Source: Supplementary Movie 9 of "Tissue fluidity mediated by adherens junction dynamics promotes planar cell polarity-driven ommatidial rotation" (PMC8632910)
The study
The authors film living pupal fly eyes in which clusters of photoreceptor cells (ommatidial clusters) rotate among surrounding interommatidial cells, and test what the kinase Nemo (Nmo) does in the tissue, using loss of function and overexpression.

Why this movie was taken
It is one of the laser ablation tests of junction mechanics, here in Nmo gain-of-function tissue (eye overexpression, apparently with sev-Gal4). A femtosecond near-infrared laser cuts one junction between interommatidial cells. Single grey panel, spinning disk confocal; the signal is taken to be E-cadherin::GFP, outlining adherens junctions. Ommatidial clusters carry more E-cadherin than interommatidial cells. The printed clock, read as min:sec, runs from 00:00 to 04:00 over 49 frames (about 5 s per frame). No scale bar is visible in the frames supplied; the exact frame of the cut is not stated.

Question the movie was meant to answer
How do the cut junction, its two end vertices and the neighbouring junctions behave over time after ablation in tissue overexpressing Nmo?

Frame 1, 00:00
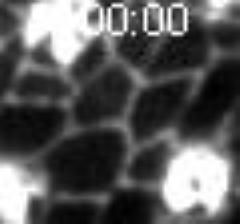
This is a living eye epithelium in which E-cadherin, taken to be the labelled protein, joins cells along apical adherens junctions. Ommatidial clusters of photoreceptor precursors, rich in E-cadherin, normally rotate as units among the interommatidial cells, which must let their contacts deform and remodel. Each junction carries tension, largely from actomyosin coupled to cadherin through catenins, and the pulls balance where junctions meet at vertices. Nemo kinase is known to be needed for rotation and to act at E-cadherin-catenin complexes. It is overexpressed here, to ask whether extra Nemo changes junction mechanics.

Cutting one junction removes its pull, so its end vertices should recoil. The initial speed reflects tension relative to drag, and the later course reflects how elastic or viscous the surroundings are. Neighbouring junctions show how far the disturbance spreads.

For now the interommatidial cells form a confluent sheet of irregular polygons, with largely continuous, fairly straight borders around the central cells, consistent with tension but not a measure of it. The intensely labelled clusters flank them. One border, just above the lower cluster, is faint; low E-cadherin or a tilt out of focus could explain that. I see no clear cut or recoil, so this is probably the baseline.

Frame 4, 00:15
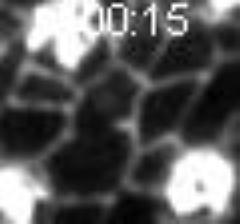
The interommatidial tissue has lost one load-bearing junction, and its end vertices have recoiled. Up to 00:10 the E-cadherin border between the two central cells is intact; by 00:15 most of it is gone, leaving a stub at the vertex nearer the round cluster, so the cut falls within that 5 s step. The vertices now sit roughly 15% further apart. The whole field also shifts between these frames, but separation between the vertices is independent of that drift.

The border crossing the stub end, previously bent inward, has straightened, as expected if the severed junction had been pulling on it. Bleaching alone would dim E-cadherin without this relaxation. The laser has probably disrupted the actomyosin attached to the junction, though myosin is not shown here. Neighbouring borders stay continuous, so visible damage is local. The junction therefore carried tension, but one post-cut frame cannot resolve the initial speed or show whether Nemo altered it.

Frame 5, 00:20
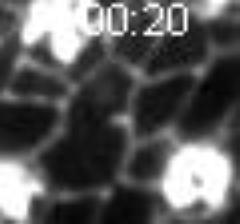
The end vertices of the severed junction are still moving apart, but more slowly. Their separation grows by about another 5% in this 5 s, against about 17% across the step containing the cut. The whole tissue also shifts. The vertex opposite the stub moves roughly twice as far as its surroundings in the outward direction, while the stub-side vertex now only travels with the tissue, so the remaining retraction is mostly at the opposite vertex.

A fast start followed by slowing is what a viscoelastic network would give: the neighbouring junctions' unbalanced pull is spent against cytoplasmic and cortical drag as the flanking borders take up the load. Two intervals cannot establish that curve, or any effect of Nemo on it.

The E-cadherin stub stays anchored to its border and is carried along with it, so that vertex has not come apart. No continuous E-cadherin border has returned across the gap, and nearby junctions remain connected with little change in shape, so the visible response is still mostly local.

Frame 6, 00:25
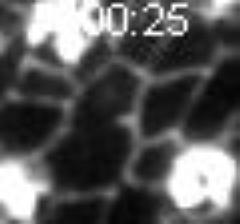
The recoil has nearly run its course. The tissue shifts as a block by about the same amount everywhere, the round cluster included, and the two end vertices travel with it. Their separation changes by no more than a percent or two, within measurement error, compared with about 5% in the previous interval. Most of the visible retraction was therefore over within about 10-15 s of the cut, though slower creep could still follow.

The flanking junctions have probably taken up the lost load, so the pulls at each vertex are close to balanced again. An early plateau would suit a largely elastic network with modest drag, but without a control it cannot be credited to Nemo.

The E-cadherin stub keeps roughly its length and stays attached to its border, so it is neither being quickly resorbed nor extending back across the gap. The surrounding interommatidial contacts remain connected and keep their shapes, with no sign of repair or neighbour exchange.

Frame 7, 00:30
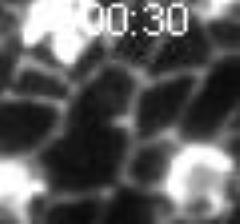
The severed junction's end vertices hold their new spacing for a second interval: both travel with the drifting tissue, and the distance between them stays the same within a few percent. This strengthens the view that neighbouring junctions have taken up the lost load and that the fast recoil is over, though creep slower than this could be hidden by the drift. The E-cadherin stub remains anchored to its straightened border at about the same length, and no continuous junction crosses the gap.

The round cluster abruptly loses signal from its interior while its rim stays intense. Five seconds is very short for photoreceptor precursors to clear that much E-cadherin, and several interommatidial borders blur while a faint one appears near the top, so the epithelium has probably moved or tilted through the focal plane. Small changes in border intensity here should therefore not be read as cadherin loss or junction remodelling.

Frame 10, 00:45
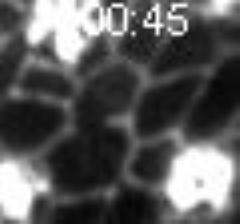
The severed junction's end vertices are now moving back together. Their separation falls by about 15% in 15 s, in three similar steps of roughly 4-6%, and is now only about 7% above its length before the cut. Both vertices move inward relative to the tissue, and the border opposite the stub again bends toward the gap.

The round cluster's interior regains its E-cadherin signal between 00:35 and 00:40. Photoreceptor precursors could not plausibly rebuild that much cadherin in 5 s, so this supports the focal-shift reading. The depth change does not explain the narrowing, however: it begins while the cluster still looks hollow and continues after its appearance has settled, and the spacing is now well below that at 00:25, when the cluster looked much the same. Passive relaxation of a cut network should not pull its ends together, so something is probably working against the recoil. Cortical actomyosin pulling across the cut is one candidate and pressure from neighbours another; neither is visible here.

The E-cadherin stub looks slightly longer, but no continuous junction crosses the gap. A faint haze fills the upper cell and ends roughly along the old boundary, suggesting that the two cells remain separate despite losing most of their shared junctional cadherin. Neighbouring contacts stay connected.

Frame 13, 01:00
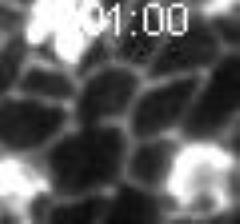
The two cells beside the cut have brought the severed junction's ends back to about the spacing they had before the cut. The end vertices come another 7-8% closer in small, steady steps, so the recoil is essentially undone within about 30 s of its peak. The border carrying the E-cadherin stub bows inward toward the gap again.

Focus does not account for this. The round cluster looks nearly unchanged until 00:55, and when its interior signal drops again at 01:00, as it did at 00:30, the vertices do not spring back: at a similar cluster appearance they are now about a fifth closer than at 00:30. The wide spacing then was a peak, not an endpoint. Renewed actomyosin contraction across the cut is a plausible cause, but myosin is not visible; pressure from neighbouring cells could also contribute.

The unlabelled gap narrows by about 40%, partly because the vertices approach and partly because E-cadherin signal reaches a little further in from both ends. That could be early reassembly or remnant junction returning to view, but the border is not yet continuous. Neighbouring contacts stay connected, with no neighbour exchange.

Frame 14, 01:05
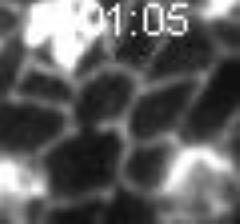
The cut junction's end vertices hold their closer spacing, differing by only a few percent from 01:00, which is within measurement error. The stub-side border stays bowed toward the gap, so the cells have neither sprung back to the wide spacing nor visibly closed further. The E-cadherin stub reaches about as far as before, still attached at its vertex, and an unlabelled gap remains beyond its free end. The junction has therefore not been rebuilt, although its ends are about as far apart as before the cut.

The round cluster loses the lower part of its E-cadherin-rich rim, leaving an arch over a diffuse interior, while the other clusters dim in patches too. Several clusters changing together within 5 s points to the tissue moving or tilting in depth, not photoreceptor precursors shedding cadherin. That the vertex spacing persists through this larger shift supports a real reversal of the recoil, though its cause remains unseen. Neighbouring interommatidial cells keep their contacts, so the mechanical disturbance still looks local.

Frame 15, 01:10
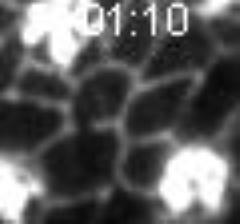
The two cells beside the cut keep its end vertices close together. Their separation is at most about 5% smaller than at 01:05, too little to count as further closure on its own, and the stub-side border still bows toward the gap. The E-cadherin stub keeps about the same length, carried along with its vertex, and a short unlabelled gap persists, so the junction is still not continuous.

The round cluster regains its E-cadherin-rich interior within 5 s, again too fast for photoreceptor precursors to rebuild cadherin, so the tissue has probably returned toward its earlier depth. The spacing barely changes as it does so, and stays at or just below its length before the cut. Depth therefore does not explain the shorter spacing, which favours a real and essentially complete reversal of the recoil, though actomyosin pulling across the cut remains a guess. Neighbouring interommatidial cells show no exchange, and the border that fades between two of them probably reflects the same shift.

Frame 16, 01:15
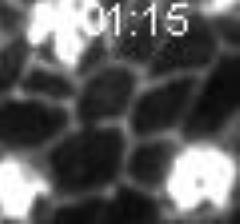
The two cells beside the cut now hold its end vertices slightly closer than before the cut, by about 6%. The tissue slides sideways as a block, the round cluster included, and the vertices travel with it, their separation changing by no more than a few percent. The pulls at each vertex are therefore probably close to balanced, though the last two small steps are in the same direction, so slow approach across the cut may not have stopped.

The E-cadherin stub stays anchored at its vertex with about the same length, and the unlabelled gap beyond its free end persists, so the cells have not rebuilt a continuous junction.

The interommatidial border that had faded near the round cluster is visible again along its length, while the cluster's interior fills in further. Both recovering within 5 s fits a return in depth and confirms that the fading was not cadherin loss. Neighbouring cells keep the same contacts.

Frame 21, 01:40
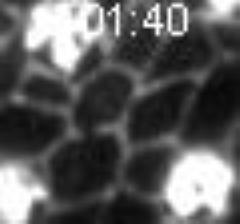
The two cells beside the cut stay close to balance for another 25 s, with its end vertices a little nearer together than before the cut, by about 4-8%. The vertices drift together with the tissue, and their spacing varies by only a few percent with no sustained trend over this interval. The round cluster keeps its E-cadherin-rich interior and notched outline throughout, so the focal depth is fairly steady and this short spacing is trustworthy.

The stub-side border still bends inward where the stub attaches. This suggests that some pull still crosses the cut, perhaps through cortex or membrane that E-cadherin does not mark. The stub's free end fluctuates without advancing, and the unlabelled gap persists, so junction repair has not visibly progressed. The upper cell's faint haze still contrasts with the darker lower cell, consistent with the two remaining separate. Neighbouring contacts are unchanged.

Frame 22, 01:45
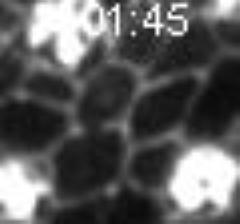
The two cells beside the cut remain balanced with the cut junction's ends slightly closer than before the cut. The tissue slides as a block, round cluster included, and the severed junction's end vertices go with it, their spacing changing by only a percent or two. There is neither renewed recoil nor further closure in this step.

The E-cadherin stub stays attached at its vertex with about the same length. Its free end is a little fainter, but the unlabelled gap persists, so the cells show neither junction repair nor clear stub loss.

Farther from the cut, the border between the two interommatidial cells above the round cluster fades along part of its length, while those cells keep their shapes and the cluster its E-cadherin-rich interior. A small local tilt probably explains this, since losing a load-bearing contact should let its vertices shift. I see no neighbour exchange, and the mechanical response remains local.

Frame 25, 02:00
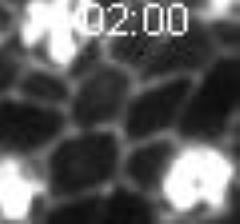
The two cells beside the cut may be starting to restore their shared E-cadherin border, while its end vertices hold nearly steady. The unlabelled gap narrows by about half between 01:45 and 02:00, with E-cadherin signal reaching further in from both ends: the stub regains the reach it had around 01:15, and a short extension now projects from the opposite vertex. Most of this happens by 01:55 and persists at 02:00, when faint signal, roughly a third as strong as in neighbouring borders, also lies in the remaining gap. The vertices come at most about 5% closer, so shortening of the cut junction alone does not easily account for it.

Cadherin regathering along still-apposed membranes is one possibility, but a small depth change could bring existing junction into view. The round cluster's central pit and notch persist, which limits but does not exclude a local tilt. The border is not yet continuous. The vertices travel with the block-like tissue shift, and neighbouring contacts are unchanged, so the force balance remains close to steady, with no neighbour exchange.

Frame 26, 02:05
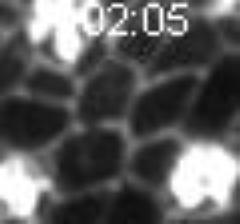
The two cells beside the cut stay close to mechanical balance. The tissue slides as a block, with the round cluster moving about as far as the interommatidial cells. The severed junction's end vertices travel with it, their spacing changing by no more than a few percent. Drift of this kind adds no measurable stretch across the cut.

The E-cadherin stub keeps roughly the reach it had gained by 02:00 but goes no further. The gap beyond its free end is still only faintly labelled and has not filled in, so the possible start of border restoration neither advances nor clearly reverses. The round cluster keeps its central pit and notch, so a large depth change is unlikely to be hiding progress, though a slight local tilt could still affect a signal this weak. Neighbouring interommatidial cells keep their contacts, with no exchange and no spreading disturbance.

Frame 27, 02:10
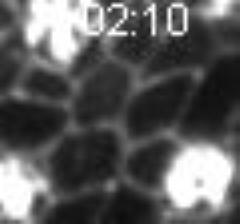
The two cells beside the cut remain in mechanical balance. The severed junction's end vertices slide with the tissue, round cluster included, and their spacing stays within a few percent, so there is neither renewed recoil nor further closure.

The E-cadherin stub becomes dimmer and less sharply bounded, while faint signal now reaches further into the gap toward the opposite vertex. Cadherin spreading from the stub along still-apposed membranes could give this pattern, and would fit the possible restoration seen at 02:00. A slight change in depth is at least as likely: several other interommatidial borders soften in the same 5 s, some vertices become more spot-like, and the round cluster's central pit deepens slightly. One frame therefore cannot show that the junction is being rebuilt, and the span across the gap is still much weaker than intact borders.

Neighbouring cells keep their contacts, with no exchange, so the lost load remains locally accommodated.

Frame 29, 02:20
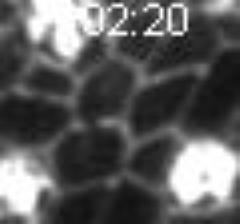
The two cells beside the cut have not restored a continuous E-cadherin border. The faint signal that bridged the gap at 02:10 thins by 02:15, and by 02:20 the E-cadherin stub is again bright and sharply ended. A dim gap, roughly a sixth of the vertex spacing, separates it from the short extension at the opposite vertex. The spread of cadherin that I raised at 02:10 is therefore not supported, and blur from a small depth change now explains it better: other interommatidial borders sharpen as well, and the one above the round cluster fades at 02:15 and returns 5 s later.

Both ends keep about the reach they had at 02:00, so that modest gain survives, though whether it is new assembly or remnant junction remains open. The end vertices drift with the whole tissue, their spacing about 10% below its length before the cut. The lower cell's apical outline is also roughly 15% smaller than before the cut, while the upper cell's is unchanged, so the lower cell may be constricting, though depth could contribute. The mechanical balance persists without a continuous cadherin-rich junction, probably because flanking borders and remaining cortex carry the load. Neighbouring contacts are unchanged.

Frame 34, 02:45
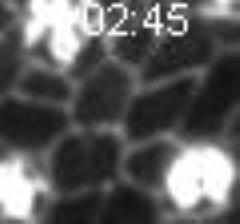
The two cells beside the cut are again gathering E-cadherin along their shared boundary. A dim gap still separates the E-cadherin stub from the opposite vertex through 02:35. It fills abruptly by 02:40, and by 02:45 even its weakest point is about half as bright as neighbouring borders. That is still dim, but about what the same stretch showed before the cut.

Unlike at 02:10, the stub's outline is only briefly softened, at 02:40, and the signal remains in the gap once it sharpens. That modestly favours cadherin re-accumulating on still-apposed membranes. The earlier reversal, and small changes in the round cluster's central pit and nearby borders, mean a slight tilt could still reveal junction at another depth.

The end vertices come perhaps 4% closer, which is near the measurement limit, so slow contraction across the cut is only a possibility. The lower cell's outline looks smaller again, by nearly a quarter relative to before the cut, which would fit apical constriction. Surrounding interommatidial cells show no neighbour exchange.

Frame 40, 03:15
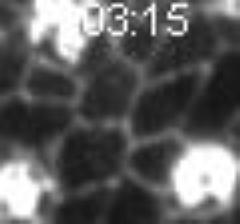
The two cells beside the cut are keeping E-cadherin along most of their shared boundary, which strengthens the case for restoration without making it uniform. Signal spans the former gap in every frame from 02:50 to 03:10 and strengthens over that time, its weakest point passing two-thirds of the brightness of neighbouring borders by 03:00. At 03:15 it weakens again, with a bright patch near the stub's inner end and a short dim segment before the opposite vertex. Cadherin regathering in clusters on still-apposed membranes is plausible; the last dimming, within 5 s, may owe something to depth.

The end vertices drift with the tissue. Their spacing dips at 03:00 to nearly a fifth below its length before the cut, then returns by 03:05 to about a tenth below. A brief pull across the cut could do this, but so could a small local tilt, and the approach is not sustained. The remaining cortex and flanking junctions probably still balance the load. The round cluster's central pit changes shape from frame to frame without progressive E-cadherin loss, and neighbouring interommatidial cells keep their contacts.

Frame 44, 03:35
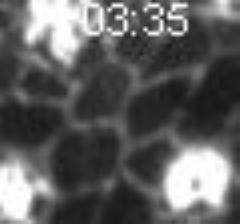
The two cells beside the cut now carry E-cadherin along nearly their whole shared boundary, which further strengthens the case for partial restoration. The weak segment before the opposite vertex fills to an almost continuous line by 03:20-03:25. By 03:35 signal extends from both vertices, leaving only a short dim break with a slight step where the two parts meet. Cadherin gathering from both ends onto still-apposed membranes would give this pattern. Previously hidden junction coming into view is still possible, since many borders soften by 03:35, but the bridge outlasts these focus changes better than the one at 02:10 did.

The end vertices keep their spacing within a few percent, even as the tissue slides as a block, most clearly in the last 5 s. Returning cadherin therefore brings no detectable shortening, and cannot show whether the junction bears tension again. Neighbouring interommatidial cells keep their contacts, and the round cluster shows no lasting E-cadherin loss.

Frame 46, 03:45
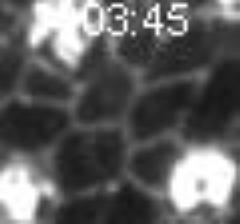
The two cells beside the cut now share an essentially continuous E-cadherin border, the clearest sign so far that their contact has been restored. At 03:40 the bridge is still beaded, with bright patches joined by weaker signal. By 03:45 it is a thin, fairly even line from vertex to vertex, close in brightness to some neighbouring borders, and the step noted at 03:35 has gone. Several other interommatidial borders sharpen too, so focus contributes, but similar sharpening at 02:20 exposed a gap and now exposes a continuous line. Cadherin clusters merging along still-apposed membranes is a plausible cause, though a final smoothing within 5 s probably owes something to depth.

The end vertices slide with the tissue, round cluster included, and keep their spacing within a few percent. The straight border is compatible with renewed tension but does not show it; only a second cut could test that. Neighbouring contacts remain unchanged.

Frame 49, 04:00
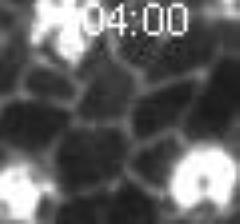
The two cells beside the cut keep a shared E-cadherin border to the end of the movie, but it is still uneven. The line stays continuous at 03:50, then becomes beaded, and at 04:00 brighter patches near both vertices and mid-span are joined by weaker signal. The smooth line at 03:45 therefore overstated how uniform the repair was. Other borders brighten or fade in the same frames, so depth probably contributes. No gap like that at 02:20 reopens, and even the weakest stretch is at least as bright relative to neighbours as it was before the cut.

The end vertices keep their spacing within a few percent, and neighbouring cells exchange no contacts.

Overall, the junction bore tension and its ends recoiled by about a quarter within about 15-20 s. They were back to their original spacing by 01:00 and finish some 7% closer than before the cut. E-cadherin returned over minutes while neighbours stayed connected. Unbleached cadherin moving in from adjoining membrane, or fresh delivery, could supply that return. Renewed tension is untested, and whether extra Nemo changed the recoil needs comparison with control cuts.

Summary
Interommatidial cells are joined by E-cadherin junctions whose actomyosin-based pulls balance at shared vertices. Before the cut (00:00-00:10) the chosen junction was continuous, though dim toward one end. Between 00:10 and 00:15 most of its E-cadherin signal disappeared and its vertices separated by about 17%. Separation reached about 23% by 00:20 and peaked near 26% at 00:30, so the junction had borne tension. Recoil slowed sharply by 00:25, presumably as flanking borders took up the load.

From 00:35 the vertices came back together steadily, reaching their original spacing by 01:00. They ended up closer than before the cut: about 7% by 01:40, 10-12% between 02:00 and 03:20 with a brief dip near 18% at 03:00, and 7% at 04:00. The approach ran before, during and after the focus changes, so depth does not explain it. A gap in E-cadherin remained at 02:35. Signal spanned it from 02:40 at about the relative brightness that stretch had before the cut, was strongest at 03:10 and 03:45, and was beaded but still spanning at 04:00. Nearby interommatidial cells stayed packed together without visible neighbour exchange.

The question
The movie answers the question well for this one junction. It recoils for about 15-20 s, its gap then shrinks, and a cadherin border is rebuilt within about 2.5 min of the cut. The flanking border carrying the stub straightened on recoil and bent inward again as the vertices returned; other nearby contacts mostly persisted.

The study's companion ablation movie gives a contrast. In its control and its Nemo loss-of-function tissue, the cut ends keep separating until filming stops at 03:00, about 2.4 min after the cuts. The control spacing grows to about 1.7 times its starting value, and neither border re-forms. Closure and rebuilding therefore distinguish this Nemo-overexpressing example, but these are single cuts in differently shaped cells.

The movie cannot give an accurate initial recoil speed at 5 s sampling, show whether the restored junction bears tension, or prove that extra Nemo caused the closure. That needs many cuts in each genotype.

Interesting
1. The vertices regained and then overshot their original spacing while the E-cadherin gap was still open (01:00-02:35). Passive relaxation would not do this. Cortex lacking detectable cadherin may have pulled across the cut, or neighbours may have pushed. Fairly sure of the order, unsure of the cause. Test: image myosin II with E-cadherin, inhibit Rho-kinase, and re-cut the gap.

2. E-cadherin extended into the gap from both ends: the surviving stub lengthened mainly between 00:30 and 01:05, and a short extension grew from the opposite vertex between about 01:00 and 02:00. Existing junction may seed repair by lateral spread or local delivery. Moderately sure, because focus varied and the two ends were also approaching. In a photobleaching movie from the study, dimmed but uncut borders partly recover over about 4 min with no obvious parting of their vertices, so cadherin exchange could contribute. Test: take z-stacks, bleach without cutting in Nemo-overexpressing tissue, and photoconvert stub cadherin.

3. The lower cell beside the cut has an apical outline about 15% smaller at 02:20, and nearly a quarter smaller around 02:45-03:05, before partly re-expanding by 04:00. The upper cell barely changes, while the small cell between the cut and the round cluster grows by about a quarter. The lower cell may be constricting in response to the wound, which could help close the gap, or the focal plane may have changed. Low to moderate confidence. Test: measure apical area and medial myosin in z-stacks, with sham-irradiated controls.

